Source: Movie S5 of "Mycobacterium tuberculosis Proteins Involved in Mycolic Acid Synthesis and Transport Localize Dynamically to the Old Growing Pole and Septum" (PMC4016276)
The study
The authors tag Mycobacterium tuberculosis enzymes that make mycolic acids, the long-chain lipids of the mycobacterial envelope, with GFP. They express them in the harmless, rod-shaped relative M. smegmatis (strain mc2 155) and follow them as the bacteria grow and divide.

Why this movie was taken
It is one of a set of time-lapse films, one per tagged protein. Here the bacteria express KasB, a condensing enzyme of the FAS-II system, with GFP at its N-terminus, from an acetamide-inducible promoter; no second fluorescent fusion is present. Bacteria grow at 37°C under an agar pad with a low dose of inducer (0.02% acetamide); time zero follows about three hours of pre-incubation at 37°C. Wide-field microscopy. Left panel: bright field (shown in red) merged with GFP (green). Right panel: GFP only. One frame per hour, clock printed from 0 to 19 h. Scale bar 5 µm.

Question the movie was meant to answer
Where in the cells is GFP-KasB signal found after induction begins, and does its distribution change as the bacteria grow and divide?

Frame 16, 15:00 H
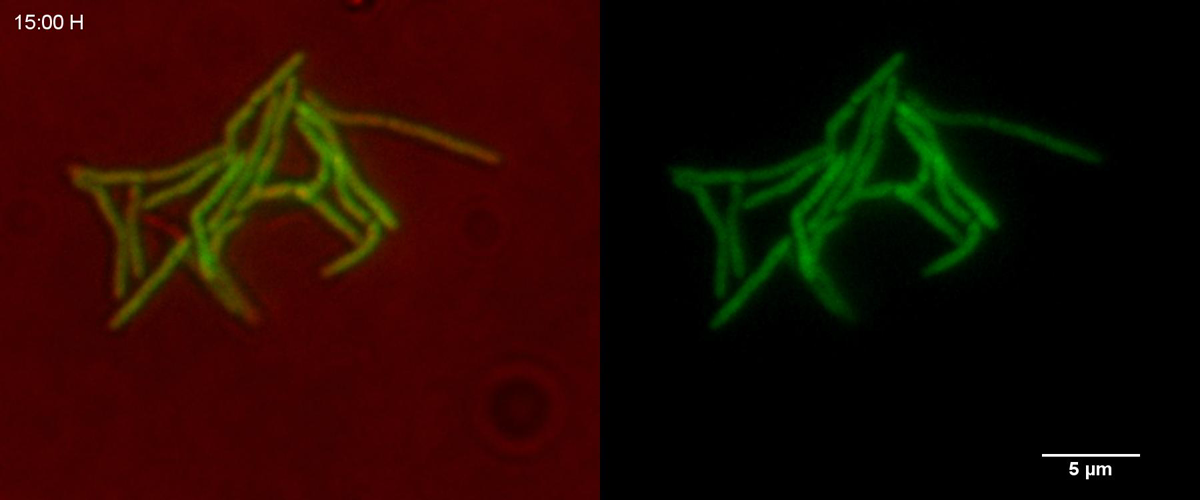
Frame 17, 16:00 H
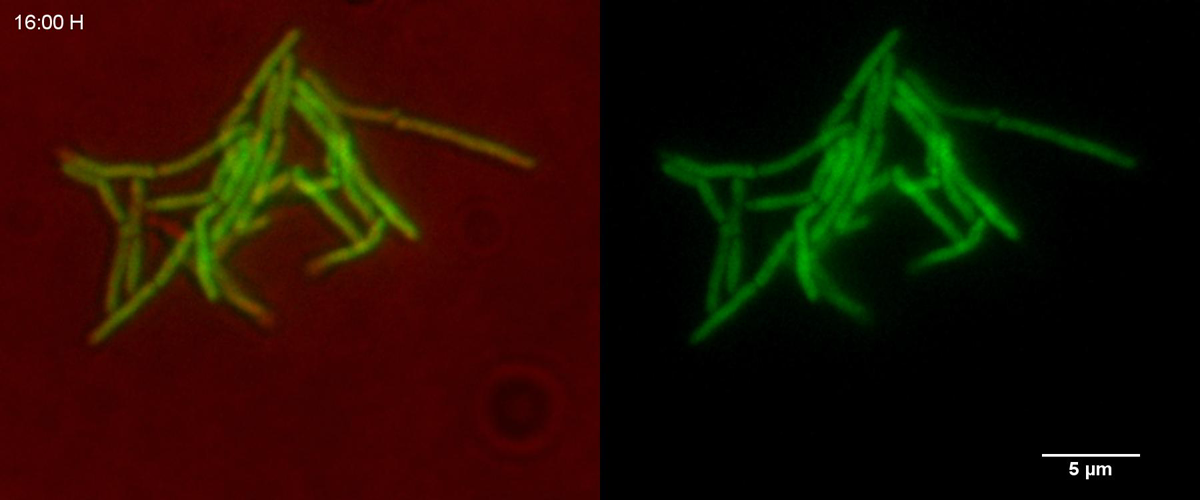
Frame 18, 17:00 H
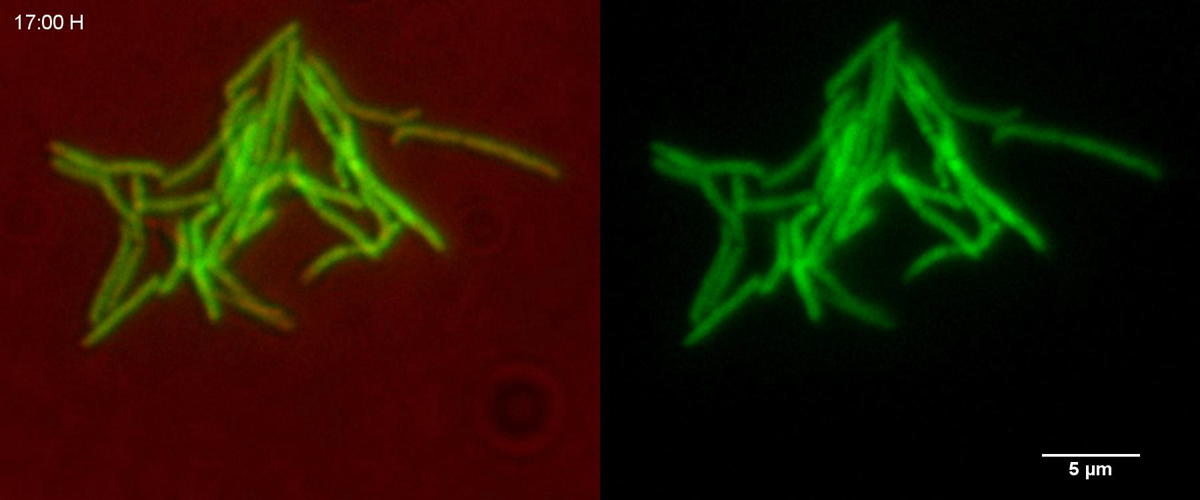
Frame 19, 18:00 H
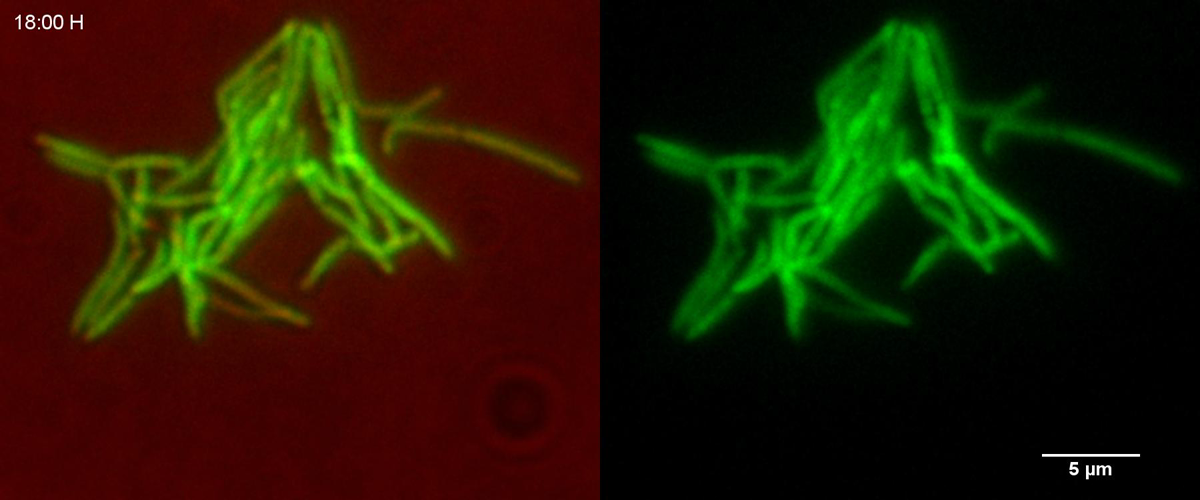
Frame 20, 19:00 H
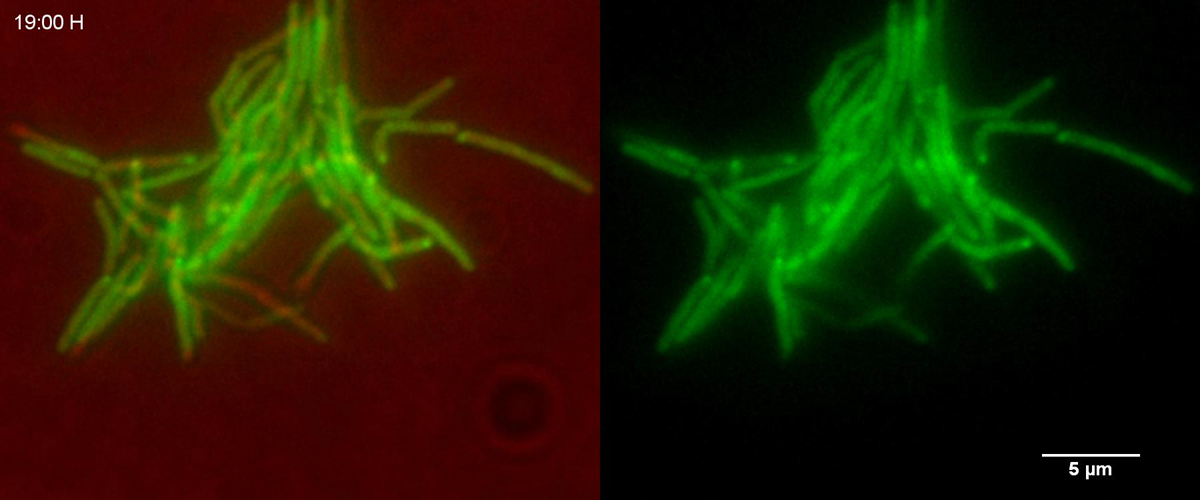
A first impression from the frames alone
Late GFP-KasB spots on recently made ends, absent from the outermost cell's far tip. Seen: at 19 h compact spots sit on exposed ends. The notes put two of them about 40% above the cell behind them. Both ends come from recent divisions, while the far tip of the same lineage has no cap. The far tip is probably an older pole, but its age was not tracked from the start. Overlap is a weak explanation on exposed ends. Known: M. smegmatis builds envelope at its poles. Guess: KasB joins a FAS-II assembly when a new pole starts growing, or excess fusion collects at new poles as aggregates. These rods were blurred at 18 h and 19 h is the last frame, so the onset time is uncertain.

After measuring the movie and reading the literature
Late KasB spots on a few cell ends
In the last hourly picture of one film, a lipid-making enzyme that had been spread through the bacteria shows bright dots on 3 of 11 measured cell ends, but only 1 of those 3 is the newest end of its cell, so a rule that it picks new ends does not hold up.

What is missing comes first. The dots are seen in one frame of one film; the other KasB film stops at 14 h, still diffuse, GFP alone stops at 15 h, and nothing here tells a working assembly from an aggregate.

Mycobacteria lengthen at their ends. Each cell has one end inherited from earlier generations and one made at the last division. The first reader saw GFP-KasB dots on recently made ends at 19 h, none on the outermost cell's far tip, and guessed that KasB joins new poles or that excess fusion gathers there.

The dots are there on 3 of 11 measured ends: hooked sister 1.89 times the cell behind, inner rod 1.57, outer cell's step end 1.41. A fourth end, 1.37, is ambiguous. The far tip is 0.75 and four other outer tips 0.79-1.01. The step end is isolated, so overlap does not explain it. GFP alone gave 0 clear dots on 5 ends, but a fresh end reached 1.17, so part of the 1.41 may be generic. MabA, the positive control, exceeds 10.

Focus was checked. By cell width 16 h is as sharp as 19 h, and its fresh step end had no dot (1.09). Blurring 19 h to match 18 h leaves the hook at 1.42 and the inner tip at 1.24; the real 18 h frame gives 1.15 and 0.82. Those two probably arose or strengthened in the last hour. The step dot cannot be timed.

Tracking weakens the new-pole reading. The far tip is the same end from time zero, so it is old. But the hook tip dates from about 15-16 h, and its cell's other end from about 19 h: that dot is on the older end of its cell. The inner rod's dot probably is too (inferred). Only 1 of 3 dots is on a newest end, and the hook's sister end, of equal age, has none. Younger against outermost ends, 3 of 5 versus 0 of 5, gives p = 0.17; with the ambiguous end, 0.18 or, if counted as a dot, 0.06.

The paper says KasB in this film is diffuse at first and forms foci at one pole at the end. It shows septal and new-pole entry, then old-pole settling, for MabA, and KasB maxima near the Wag31 pole with wide scatter. It does not plot KasB foci by tracked pole age. The bare outer tips are a mild mismatch with its old-pole conclusion, in one colony.

Best reading: ordinary late FAS-II polar focus formation on a few ends (55%), with aggregation the main rival (30%). Cause untested.

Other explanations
1. Aggregates of excess fusion lodging at ends (30%). For: only after long induction; some bright spots not clearly at tips (near 734,164). Polar aggregates are known in M. smegmatis (PMC6787098 abstract). Against: the paper finds 21% polar index at 6 h, foci not tracking expression, and GFP-KasB active in a kasB mutant; activity does not exclude partial aggregation.
2. New-pole-specific recruitment (10%). For: step end, 0/5 outermost tips, MabA precedent. Against: 2 of 3 spots on the older end of their cell; sister end without spot.
3. Overlap or scattered light for all three (5%); for hook or inner tip singly about 20%. The step end is isolated, but GFP alone reaches 1.17 at a fresh end, so part of its excess may be generic.
Separate question, timing: spots present earlier but hidden by blur (10%). Against: sharp 16 h frame, and the blur test for hook and inner. Not excluded for the step end.
Bright-field granules do not coincide with the tip spots, by eye only.

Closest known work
PMC4016276 (opened; nearest): same movie, late KasB foci at one pole, septal/new-pole-first then old-pole for other FAS-II proteins. Left as new: only that 1 of 3 clear KasB foci in S5 is on the newest end, 2 are on the older end of their cell, and 0 of 5 outermost tips carry one.
PMC10148836 (opened, passages): MmpL3 prefers the old pole like Wag31, MmpL10 slightly enriched at the new pole; same organism and question, different proteins, no KasB in the passages returned.
PMC6787098 (opened; only abstract text returned): polar aggregates in M. smegmatis depend on HspX; different protein.
PMC9118679 (search listing only): EccA3 at the growing pole.
PMC9678360 (search listing only): LamA and asymmetric polar growth.
In 5 searches no paper tracking KasB by pole age was found.

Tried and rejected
Automatic curvature-based spot counting finds the strong MabA foci (46 in the last S2 frame) but in the KasB movie also hits plain tips and crossings, so not used. Bright-field granules as source of the spots: no match by eye. Ratio 2.03 at the small rod's other end: overlap, discarded. InhA, MmpL3 and the other Wag31 movies not opened.

